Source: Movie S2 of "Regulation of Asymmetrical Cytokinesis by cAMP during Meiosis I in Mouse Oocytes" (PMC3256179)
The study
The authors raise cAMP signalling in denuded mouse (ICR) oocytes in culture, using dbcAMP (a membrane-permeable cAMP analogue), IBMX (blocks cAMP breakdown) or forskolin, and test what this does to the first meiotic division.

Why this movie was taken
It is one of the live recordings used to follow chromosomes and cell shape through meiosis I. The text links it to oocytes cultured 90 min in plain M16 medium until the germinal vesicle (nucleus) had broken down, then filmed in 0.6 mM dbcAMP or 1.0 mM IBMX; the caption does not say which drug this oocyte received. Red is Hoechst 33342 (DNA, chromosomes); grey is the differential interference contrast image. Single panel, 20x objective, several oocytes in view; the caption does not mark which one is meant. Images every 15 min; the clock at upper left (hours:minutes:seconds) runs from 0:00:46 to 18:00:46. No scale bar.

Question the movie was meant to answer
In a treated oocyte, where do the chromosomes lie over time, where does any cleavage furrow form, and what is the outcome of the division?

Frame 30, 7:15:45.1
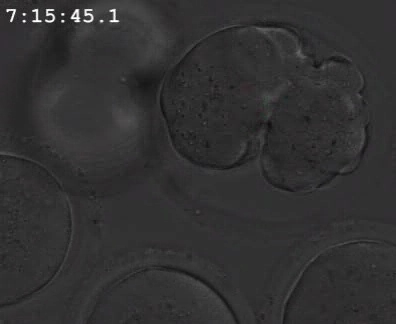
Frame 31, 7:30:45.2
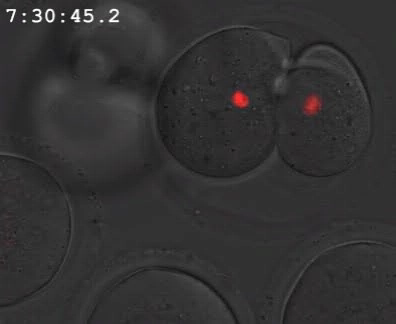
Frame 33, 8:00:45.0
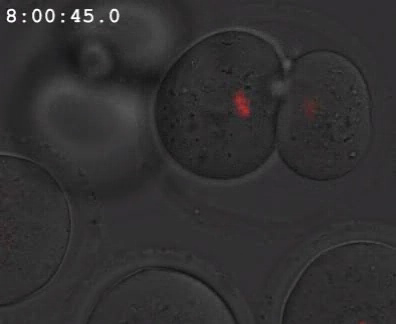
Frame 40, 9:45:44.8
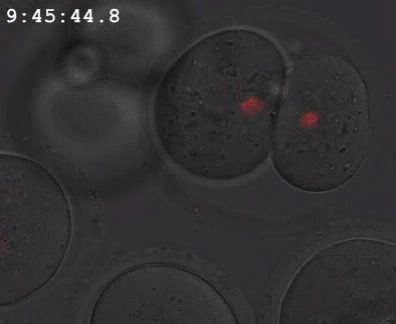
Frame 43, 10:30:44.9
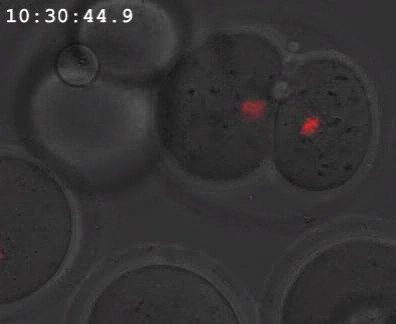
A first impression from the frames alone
Mid-cell meiosis I cut yields two large cells that each set up an apparently stable metaphase II. Seen: the Hoechst band stays near the cell centre until 6:30, splits at 6:45, a furrow cuts mid-cell, and each large daughter keeps one DNA mass with no second cut and no visible nucleus to 18:00. Known: meiosis I is normally highly asymmetric, and central spindles can give near-equal cuts. Inference: cAMP raised after nuclear breakdown may uncouple anaphase from spindle migration while leaving cytokinesis and the metaphase II hold working. The outcome is what the movie was designed to record; the durability and the parallel hold of both halves are the less expected part. There is no untreated control in the field.

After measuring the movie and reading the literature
Egg halves both rebuild chromosome plates after division
In one filmed mouse egg cell from a study of raised cAMP, the first division makes two large cells instead of one large and one tiny cell, and each half gathers its chromosomes into a plate or ring without dividing again, an outcome the paper mostly reports and others have tested further.

What could not be tested comes first. There is no spindle or cyclin label, no z-stack, and no statement of which drug this oocyte received, so metaphase II arrest and its cause are not shown by this movie. The count is one oocyte.

A mouse oocyte normally moves its first spindle to the cortex and discards half its chromosomes in a tiny polar body. Here the chromosomes are 7 px from the cell's centre and 74 px from the outline at 6:30. They separate at 6:45, a furrow shows at 7:00, and two large cells with DNA are present at 7:30. The smaller has about 40% of the projected area, and axial lengths differ about 1.30-fold. No regression or second cut is seen to 18:00.

The halves then look different. In the smaller, DNA forms a band, brighter at its centre in 34 of 34 frames. In the larger it forms a ring with a dim centre in 12 of 12 frames from 11:45 to 14:30. The ring's diameter matches the band's length, as expected if both are metaphase plates seen from different sides. No nucleus is visible in sampled DIC frames. The best reading is that both halves reached a metaphase-II-like plate.

The stability claim is weaker. After about 14:30 the ring is lost: the mass elongates, its centre brightens relative to its surround, and its signal halves, while the other half's signal does not. Artificial blur of the ring did not reproduce this. Tilt plus defocus is possible, and so is a real change. The first reader's "10 h" hold of both halves is therefore not supported as stated.

None of four other movies repeats the outcome. S4 cuts centrally but fuses back; S3 and S5 regress; S1 is normal.

The central cut is the source paper's main result, and Fig 3B shows this oocyte. Two-cell divisions occurred in 10/50 and 7/52 treated oocytes, and a PKA inhibitor removed them. The text gives a ratio below 1.1 for such cells; this cited example measures nearer 1.3. The halves' meiosis II state is not discussed there, but others describe it: Arp2/3 disruption gives "2-cell-like MII oocytes", and DMSO-induced ones extrude a second polar body from each half after sperm injection.

What is left is small. The smaller half's plate sits at its projected centre, not the cortex, while the larger half's DNA stays off-centre. Measuring plate-to-cortex distance in 3D, with and without drug washout after the cut, would test whether the migration block lasts.

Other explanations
(1) Right half at MII, left half leaves metaphase or decondenses late. FOR: left shape and signal change after about 14:30 that blur alone does not reproduce. AGAINST: clear ring before, no nucleus seen, earlier bar-to-ring change suggests the plate can turn. About 20%.
(2) Left ring is a prometaphase ring, never a full plate. FOR: a ring alone cannot separate the two. AGAINST: its diameter matches the other plate and a bar came first. About 12%.
(3) Spindle at the cortex above or below the plane before anaphase. FOR: single plane. AGAINST: central furrow, two large daughters. About 5%.
(4) Incomplete abscission. FOR: S4 looked similar and regressed. AGAINST: no regression for about 10.5 h; a thin bridge cannot be excluded. About 10%. This can hold alongside the main reading.
(5) Odd cell shape or neighbour contact, not the drug, placed the cut. The oocyte is lobed at 1:00-3:00. Not testable here; the paper had no two-cell divisions in controls.
(6) Parthenogenetic activation. No pronuclei, no new polar body seen. Under 3%.

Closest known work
Nearest opened: PMC4074394. DMSO-treated mouse oocytes fail spindle migration and form '2-cell-like MII oocytes'; one sperm head per half gave a second polar body from each half and start of cleavage. Same: central division to two large MII halves. Different: DMSO rather than cAMP, fixed and ICSI samples rather than a continuous film. It goes further functionally.
PMC3072972 (opened): Arp2/3 disruption, spindle does not migrate, central cytokinesis, '2-cell-like MII oocytes' (2011). Same outcome, different perturbation.
PMC3256179 (source, opened): same oocyte and cut; MII state not discussed.
PMC6168559 (passages): Mos depletion gave unusually large polar bodies in 49%, a second polar body in 15%. Related, not a two-half hold.
PMC8962687 and PMC11095938 (not opened, abstract openings): spindle or actin defects with large polar bodies.
LEFT AS NEW: only the live view of paired band and ring in one oocyte, and the small half's central plate. No paper found in 8 searches filmed these under raised cAMP; the search covers titles and abstracts only.

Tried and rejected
Repeated or spliced frames: none. Left mass as a nucleus at 11:45-14:30: rejected, ring with a dim hole and no envelope. Late left change as simple blur: tested and not reproduced, so left open. Exact equality of halves: rejected, ratio about 1.30. Red signal as DNA content: not used, focus dominates it. Asynchrony between halves: not claimed, viewing angle and focus differ.

